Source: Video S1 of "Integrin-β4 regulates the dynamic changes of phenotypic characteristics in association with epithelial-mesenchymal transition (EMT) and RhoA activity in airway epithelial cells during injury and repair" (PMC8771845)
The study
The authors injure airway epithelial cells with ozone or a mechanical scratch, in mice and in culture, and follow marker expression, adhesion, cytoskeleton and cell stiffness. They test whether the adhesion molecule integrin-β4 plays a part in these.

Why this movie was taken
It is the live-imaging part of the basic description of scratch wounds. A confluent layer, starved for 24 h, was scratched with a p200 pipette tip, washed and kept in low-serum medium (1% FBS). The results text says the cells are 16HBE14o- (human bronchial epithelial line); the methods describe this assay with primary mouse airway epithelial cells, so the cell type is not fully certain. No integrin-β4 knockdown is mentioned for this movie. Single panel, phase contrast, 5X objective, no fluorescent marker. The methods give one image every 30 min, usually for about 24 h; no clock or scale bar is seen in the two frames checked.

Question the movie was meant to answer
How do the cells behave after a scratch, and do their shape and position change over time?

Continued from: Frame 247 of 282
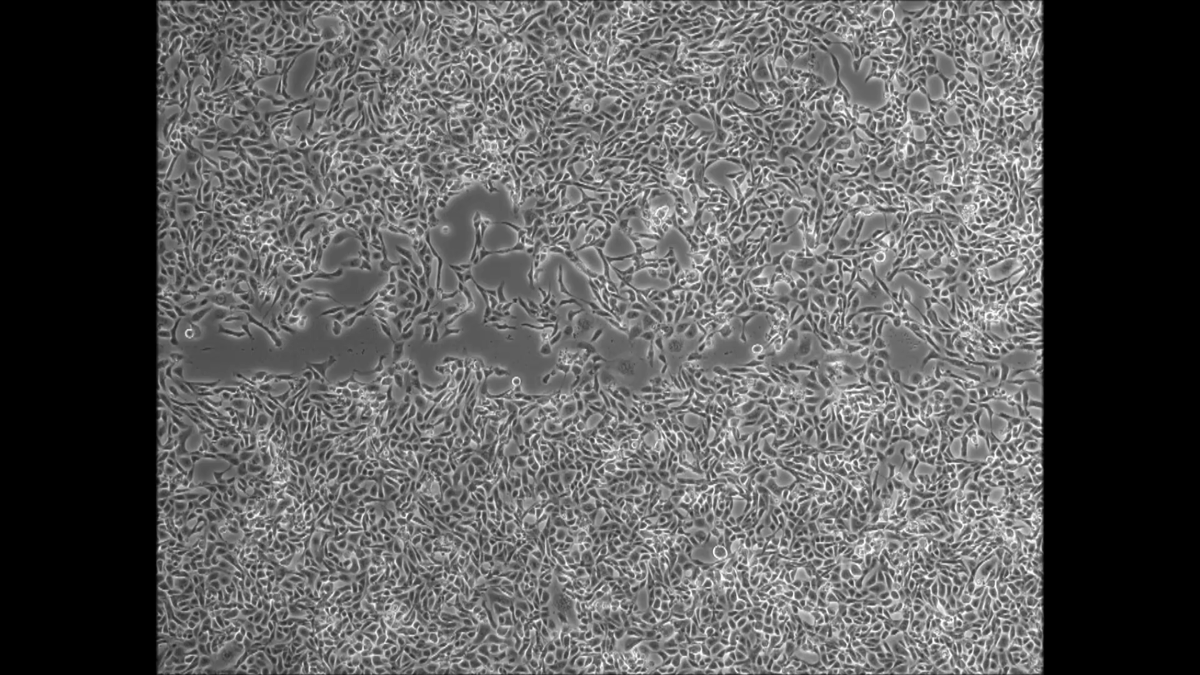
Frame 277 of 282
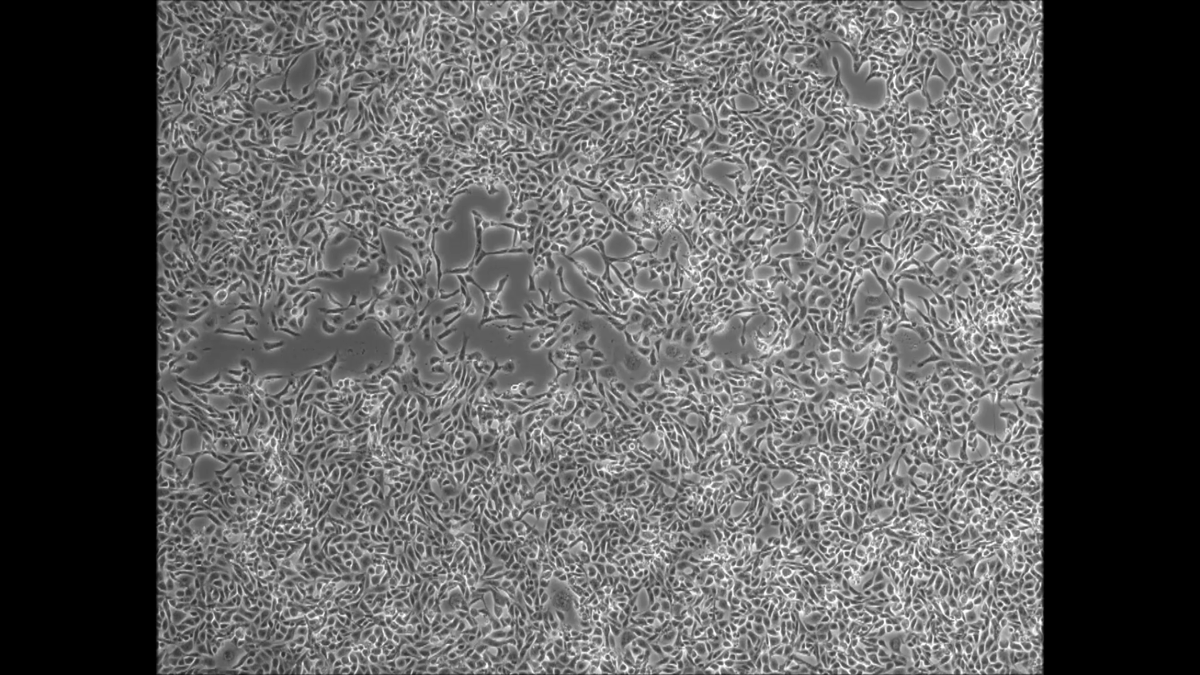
The epithelium keeps sealing the wound, and the left bridge, which had stayed thin, now recruits neighbours. Elongated cells gather beside it and rise from the lower margin, and the bridge broadens mainly toward the middle pocket. The earlier failure to fill sideways was therefore a delay, perhaps until enough followers arrived. The wide left pocket narrows only slightly, mostly through loose spindle cells entering from above.

The right-hand arc draws in further, though its centre still shows the scratch remnants present from the start and no clear cell, so it is probably still bare. The large, flat cells right of centre remain spread. The central openings shrink modestly, but a smooth patch enlarges in the lower sheet at the far right, so strain or flattening still shifts locally.

The three large cells that had rounded up meet different ends. The one in the lower sheet breaks into bright granules early, and the one in the right pocket does so at the end, which fits death and fragmentation. The one behind the right-hand arc loses its bright rim after about three hours and a large flat cell lies in its place, so it apparently respread alive. Rounding is therefore reversible in some cells; a prolonged mitosis or a temporary loss of grip could explain that one.

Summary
Airway epithelial cells close a scratch by crawling from both margins, still largely attached to their neighbours. The file holds 47 distinct images, which at one per 30 min spans about 23 h; frame 247 is a near-repeat after refocusing. By frame 37 (~3 h), edge cells had flattened and both sheets had narrowed the gap by about a fifth. By frame 73 (~6 h), the lower sheet had slowed, the upper margin was lobed, and openings crossed by elongated cells appeared behind it; strands across them later snapped. Through frame 145 (~12 h), finger-like groups did a growing share of the advancing, while closure slowed only slightly. Opposing fingers began bridging the wound around frame 181 (~15 h); some links failed, others thickened, and cells filled the right-hand pockets (frames 217–241, ~18–20 h). By frame 277 (~22.5 h), the left bridge had broadened, but left pockets and upper openings remained. Cell movement within the sheets fell at least threefold between the first hours and frame 217. Protrusion, matrix grip and pull through cell-cell junctions probably drive closure, though none was measured.

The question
Yes: cells change both shape and position, and the movie shows this clearly. Position changes from frame 1 to 37 as margins advance past fixed remnants, and from 181 to 277 as cells occupy formerly bare surface. Shape changes from rounded to flattened at the edge by frame 37, and to elongated in fingers and strands by 73–181; a few large flat cells round up, and at least one apparently respreads. The answer to how they do it is only partial: phase contrast at 5X resolves neither lamellipodia nor junctions, division was not counted, and integrin-β4 was neither seen nor altered. One wound cannot establish typical rates.

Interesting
First, the upper sheet opens behind its front (frames 55–277), whereas the lower stays mostly continuous. Strands there snap and recoil (frames 73–115), so tension exceeding cohesion is likely; scratch damage or cell loss could also contribute. I am confident of the difference and the breakage, less of the cause. Traction-force microscopy, E-cadherin and death imaging, and repeat scratches would test it.

Second, large, flat cells cover the wound right of centre (frames 217–277). One was already large at the upper margin by frame 19, and another entered from the lower margin around frame 109, so the margins carry them in. They may be well-spread ordinary cells, or senescent or polyploid ones. Sparse membrane labelling, DNA-content measurement and senescence staining would distinguish these.

Third, some very large flat cells draw up into bright spheres. One in the upper sheet does so between frames 25 and 37 and fragments at about frame 205; of three that round up around frames 217–229, two fragment (frames 253 and 277) and one seems to respread (about frame 265). The flat-to-sphere sequence is clear. Death, prolonged mitosis or loss of grip could explain it; DNA, caspase and adhesion reporters would separate them.

